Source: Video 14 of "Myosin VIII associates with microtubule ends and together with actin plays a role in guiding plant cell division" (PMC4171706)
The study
Plant cells divide by building a new wall, the cell plate, with a microtubule-based structure called the phragmoplast, which also contains actin and expands from the cell centre to the cell edge. The authors use live imaging and genetics, mainly in the moss Physcomitrella patens, to ask what actin and class VIII myosins do in this process.

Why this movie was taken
To follow an actin nucleator, the class II formin For2A, during cytokinesis. It shows a moss protonemal apical cell with For2A-GFP (green) and mCherry-tubulin (red, microtubules); no drug treatment is mentioned. Single panel, both channels merged, one focal plane on a laser scanning confocal microscope. One frame every 5 s, 61 frames, printed clock 0 to 300 s; the clock starts with the recording, not at a stated stage of division. Scale bar 5 µm. For other movies the paper notes that chloroplasts, large globular structures, autofluoresce in the GFP channel.

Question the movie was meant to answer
Where is For2A-GFP relative to the phragmoplast microtubules, and does its distribution change over time?

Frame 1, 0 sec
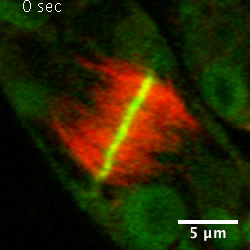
This moss apical cell is in cytokinesis, with a phragmoplast already well built and the cell plate probably assembling at its midline. The phragmoplast is two opposed sets of microtubules whose plus ends face the division plane. In plants generally, vesicles carrying wall material travel along them and fuse into a plate, and the array grows outward as microtubules are added at its rim and lost behind it. Actin is present too, and For2A, a class II formin, nucleates and elongates its filaments; in earlier moss work its PTEN-like domain bound the membrane lipid PI(3,5)P2 (PMC6982070). Its position therefore suggests where actin might be made, though actin itself is unlabelled here.

For2A-GFP is already concentrated in a narrow, nearly continuous band about 10 µm long, between the two mCherry-tubulin halves and little along the microtubules, so it sits at the midzone, probably on plate membranes or vesicles. For2A is about as strong in the middle of the band as near its ends, and dense microtubules flank the centre much as they flank the margins, so this is still a solid disc rather than a ring. Both band ends stop short of the side walls, which suggests expansion is unfinished. The rounded bodies outside are probably autofluorescent chloroplasts. The movie will test whether For2A stays across the midzone or shifts toward the growing edge.

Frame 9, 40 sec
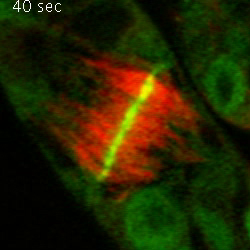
The phragmoplast is remodelling its microtubules while For2A holds its place at the midzone. For2A-GFP still forms a continuous band of about 10 µm between the two halves, with neither clear loss from the centre nor build-up at the rim, so steady recruitment or retention there, probably on plate membranes, fits better than a brief visit. Exchange of individual molecules cannot be judged from this.

The tubulin array is less stable. The dense bundle beside the lower end of the band thins, and gaps between bundles deepen away from the midzone, while the upper margin stays strong. This probably reflects microtubule turnover, although bundles shifting out of the single focal plane could contribute.

The band itself has hardly lengthened, so expansion is slow on this timescale. At its upper end, a faint GFP strand now reaches past the main tubulin array toward the side wall. It could be For2A ahead of the plate edge, or just a cytoplasmic strand; whether it persists will help decide.

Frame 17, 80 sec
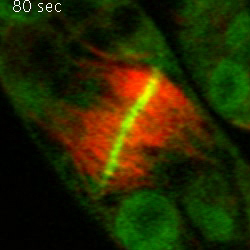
The phragmoplast is redistributing the outer ends of its microtubules without shrinking overall, while For2A stays where the two microtubule halves meet. On the side facing the large probable chloroplast, bundles nearest the lower margin shorten by about half a micrometre and leave a nearly tubulin-free notch, yet those in the half nearer the upper wall reach somewhat farther from the plate than before. The microtubules flanking the centre keep their length of roughly 3.5 µm on each side. This suggests local turnover at the ends far from the midzone, where minus ends would lie, rather than a general retreat, although movement out of focus could contribute. Tubulin stays strongest around the upper end.

For2A-GFP remains continuous along the midzone, with no central clearing. The band is perhaps a few tenths of a micrometre longer, but its faint ends make this uncertain. It has also gone from nearly straight to gently bent, with the middle bowed by almost half a micrometre at 60-75 s, probably because a young plate is still flexible and microtubules or cytoplasm push on it unevenly.

The strand beyond the upper end faded within about 10 s and did not return as a distinct strand, so it was probably a transient cytoplasmic strand rather than a lasting For2A track ahead of the plate.

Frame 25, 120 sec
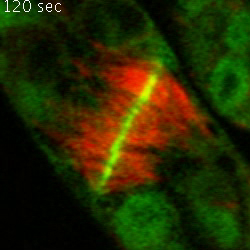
The phragmoplast is beginning to lose material from its interior, and For2A takes part in that change. In the middle of the midzone For2A-GFP, even with the margins at 80 s, falls by about a fifth from roughly 100 s while the parts nearer both ends hold or gain, so the band becomes thinner and beaded at its centre but stays unbroken. This may be early release from the oldest part of the plate; uniform bleaching would have dimmed the ends too. Microtubules beside the same stretch thin by only about a tenth. Nearest the upper side wall, tubulin that was a broad dense block is patchier, with a distinct bundle left along the wall, and bundles at the lower margin next to the large chloroplast are well defined again. Focus could contribute.

At the edges For2A extends outward. From 100 s a small For2A spot appears beyond the upper tip, and by 110-120 s a fainter stretch joins it to the band. The lower tip also fills in while a brighter spot just behind it barely moves. Together the band gains about 1 µm, mostly at the upper end, which fits For2A being added at the edge rather than the whole band sliding.

The band is somewhat straighter than at its most bent but remains gently bowed.

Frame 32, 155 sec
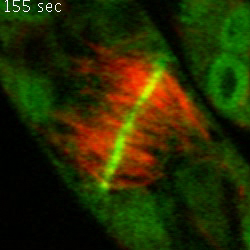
The phragmoplast is resolving into separate microtubule bundles that converge on the plate's edges, while For2A still spans the whole midzone but is clearly weaker in its middle. On the side facing the chloroplasts, the interior tubulin thins into fine strands with gaps, and the microtubules there shorten toward the plate. A strong bundle along the upper wall persists, and at the lower margin a thin outer bundle arches into the tip, separated from its neighbours by a widening gap. This supports interior loss with retention at the rim, as when the solid phragmoplast of Arabidopsis opens into a ring (PMC11074315), although the large chloroplast fades from view, so part of the lower-margin change may come from material moving through the focal plane.

For2A-GFP at the lower tip is a separate patch from about 125 s, set off from the main band by a dimmer stretch, then joins it and ends as a compact spot where the outer bundle meets the plate. Probably For2A-bearing membrane at the edge is being consolidated into the plate. The band barely lengthens in this interval. Its centre stays about a quarter to a third weaker than its margins, so For2A is becoming edge-weighted without yet being restricted to the rim.

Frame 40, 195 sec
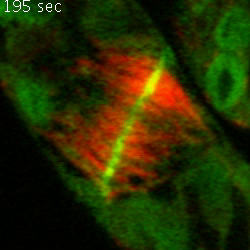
The older middle of the plate is losing For2A quickly, while the phragmoplast concentrates its microtubules toward the plate's edges. For2A-GFP is still unbroken along the midzone, but its middle stretch falls from about two-thirds to about two-fifths of the level near the ends, the steepest loss so far. The upper segment keeps its earlier strength, so bleaching cannot explain the difference. This probably reflects For2A leaving the older plate membrane, though a plate that thins as its membranes consolidate could look similar. Microtubules immediately beside the same stretch hardly change overall, so For2A loss is not simply a copy of microtubule loss.

At the lower edge, For2A appears as a diffuse patch near 170 s, then as small spots beyond the earlier tip, and finally as a faint extension. Together with a faint upper tip closer to the wall, this suggests patchy outward growth, probably under 1 µm.

Beside the upper wall, the separate bundle merges into a dense wedge of tubulin by 190 s, so added or regrouped microtubules, not just selective survival, probably build the rim. Chloroplasts shift again, so focus may contribute.

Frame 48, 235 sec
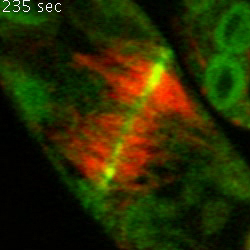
The phragmoplast is splitting into two edge-weighted groups of microtubules, matching the pattern For2A already shows. Between the dense array by the upper wall and the bundles at the lower edge, the two sides of the plate change differently. On the side away from the upper-wall wedge, tubulin thins right beside the plate; on the wedge side, it stays dense next to the plate but its far reaches shorten by a micrometre or more. The wedge also loses part of its tail along the wall, so the microtubules probably keep shortening from their distal, minus-end side.

For2A-GFP in the central stretch stays low and now changes little. It recovers slightly near 215-220 s, then drops to just over a third of the level at the margins by 230-235 s, while the upper segment and a compact lower spot stay bright. This strengthens the case for For2A loss from the older plate, although the centre is not cleared and focal drift could contribute.

From about 225 s a compact For2A spot appears against the upper side wall, set off from the band by a narrow dimmer gap, perhaps membrane gathering where the plate will meet the wall. The lower end shows no clear net advance.

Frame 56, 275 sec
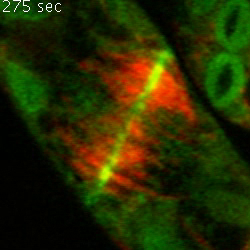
The plate's lagging lower edge is now advancing, and For2A reaches toward both side walls. From about 255-260 s, For2A-GFP extends as a faint strand beyond the lower bright spot, angled toward the nearby side wall, and by 275 s it approaches the cortex, roughly 1 µm past its 235 s end. The strand persists for several frames while the bright spot moves much less, which again fits For2A being added at the edge, probably on newly delivered membrane, rather than the whole band sliding. At the upper end, the spot against the wall loses the gap that separated it and becomes continuous with the band, consistent with contact, although fusion cannot be seen.

Microtubules keep regrouping at the edges: the central tubulin thins to patches and shortens on both sides of the plate, the upper array stays dense, and by 270 s a sharp bundle converges on the lower bright spot. For2A is brightest in these same two regions, but a weak, beaded line at about a third of that level still crosses the centre. It is therefore edge-enriched without having left the older plate, though focus may contribute.

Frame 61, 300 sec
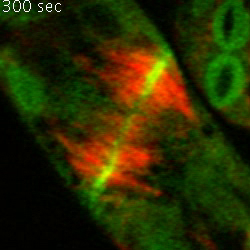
The plate's lower edge is being filled in rather than pushed farther out, and For2A is now clearly strongest in the two outer parts of the plate. The faint For2A-GFP strand that had almost reached the cortex hardly advances, but by 290-300 s it thickens and brightens, while the compact spot behind it spreads into a longer segment. This fits continued delivery of For2A-bearing membrane to the edge, and its persistence argues against a passing cytoplasmic strand. Both ends now meet GFP signal at the side walls, although that signal is diffuse and fusion cannot be judged.

The microtubules regroup the same way: the lower bundles gather into a denser cluster on both sides of the plate, the upper array stays dense, and between them the microtubules are thinner and shorter, reaching only about 2 µm from the plate instead of about 3.5 µm at the start.

For2A in that gap is at its dimmest, a thin line that sinks close to background just inside the upper segment. Over five minutes its central signal has dropped by about 70%, while the margins lost only some 15%. For2A therefore stays at the midzone and becomes edge-weighted as the phragmoplast does, probably where new plate is forming. Cytokinesis is unfinished, and focal drift may exaggerate the dimming.

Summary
In this dividing moss cell, two opposed microtubule sets, the phragmoplast, probably carry membrane and wall material to a plate forming between them. The formin For2A, which can build actin filaments, sits at this midzone from the start.

From 0 to 80 s, For2A-GFP forms a nearly continuous, evenly bright band about 10 µm long, flanked by dense microtubules across its whole length. From about 100 s, For2A weakens in the middle and a For2A spot appears beyond the upper tip. By 120–155 s the centre is a quarter to a third weaker than the margins, and interior microtubules thin and shorten. By 200 s central For2A is at about two-fifths of the margins, and by 235 s just over a third. From about 225 s a compact For2A spot lies against the upper wall and then joins the band. From 255–260 s a faint strand extends from the lower edge, then fills in by 300 s.

The band ends near 12–13 µm, with both tips meeting diffuse cortical signal. Microtubules form two edge-weighted groups, with thinner and shorter ones between. This fits outward plate growth by addition at the edges, but the plate itself is unlabelled and its completion is not seen.

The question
For2A-GFP lies in a narrow band at the phragmoplast midzone, where the two microtubule halves meet, and little follows the microtubules' length. The 0 and 80 s frames show this clearly.

Its distribution does change. It is nearly uniform until about 80 s, weakens centrally from about 100 s, falls fastest between 150 and 200 s, and at 300 s is strongest in the outer segments beside the densest tubulin. Over the movie the centre loses about 70% of its For2A signal and the margins about 15%. A thin central line remains, close to background at its weakest point, so For2A becomes edge-enriched rather than strictly edge-restricted.

The movie answers location clearly, and change over time clearly for this cell. It covers one cell and one focal plane, and focal drift could exaggerate the dimming. Uniform bleaching would not spare the ends. Actin assembly is not shown.

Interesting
1. For2A leaves the plate centre faster than microtubules do. From 80 to 200 s, central For2A falls by more than half, while tubulin immediately beside that stretch falls by about a fifth. For2A may be released as the plate membrane matures, perhaps as its lipids change, since its PTEN-like domain binds PI(3,5)P2 (PMC6982070). Confidence is moderate, because the microtubules also shorten and focus may drift. Z-stacks with plate-membrane and PI(3,5)P2 markers, plus photobleaching of centre and edge, would test this.

2. For2A spots, patches and strands appear beyond the brighter band. At the upper end a spot from 100 s is followed by lengthening, and the lower strand persists from about 255 s and fills in. For2A may reach the edge before the plate consolidates, perhaps seeding actin toward the cortex. Confidence is low to moderate, because diffuse cytoplasmic GFP overlaps. Imaging For2A with Lifeact and a membrane dye, with and without latrunculin B, would show whether actin forms there and whether the extension depends on it.

3. The band bows most at 60–75 s, by almost half a micrometre, stays partly bowed until about 190 s, and is straightest after 260 s, once the upper end meets signal at the wall. The young plate may be flexible and straightened by tension or edge attachment. The bend is clear, but the cause is a guess. Laser-cutting edge microtubules or disrupting actin while tracking plate shape would test it.

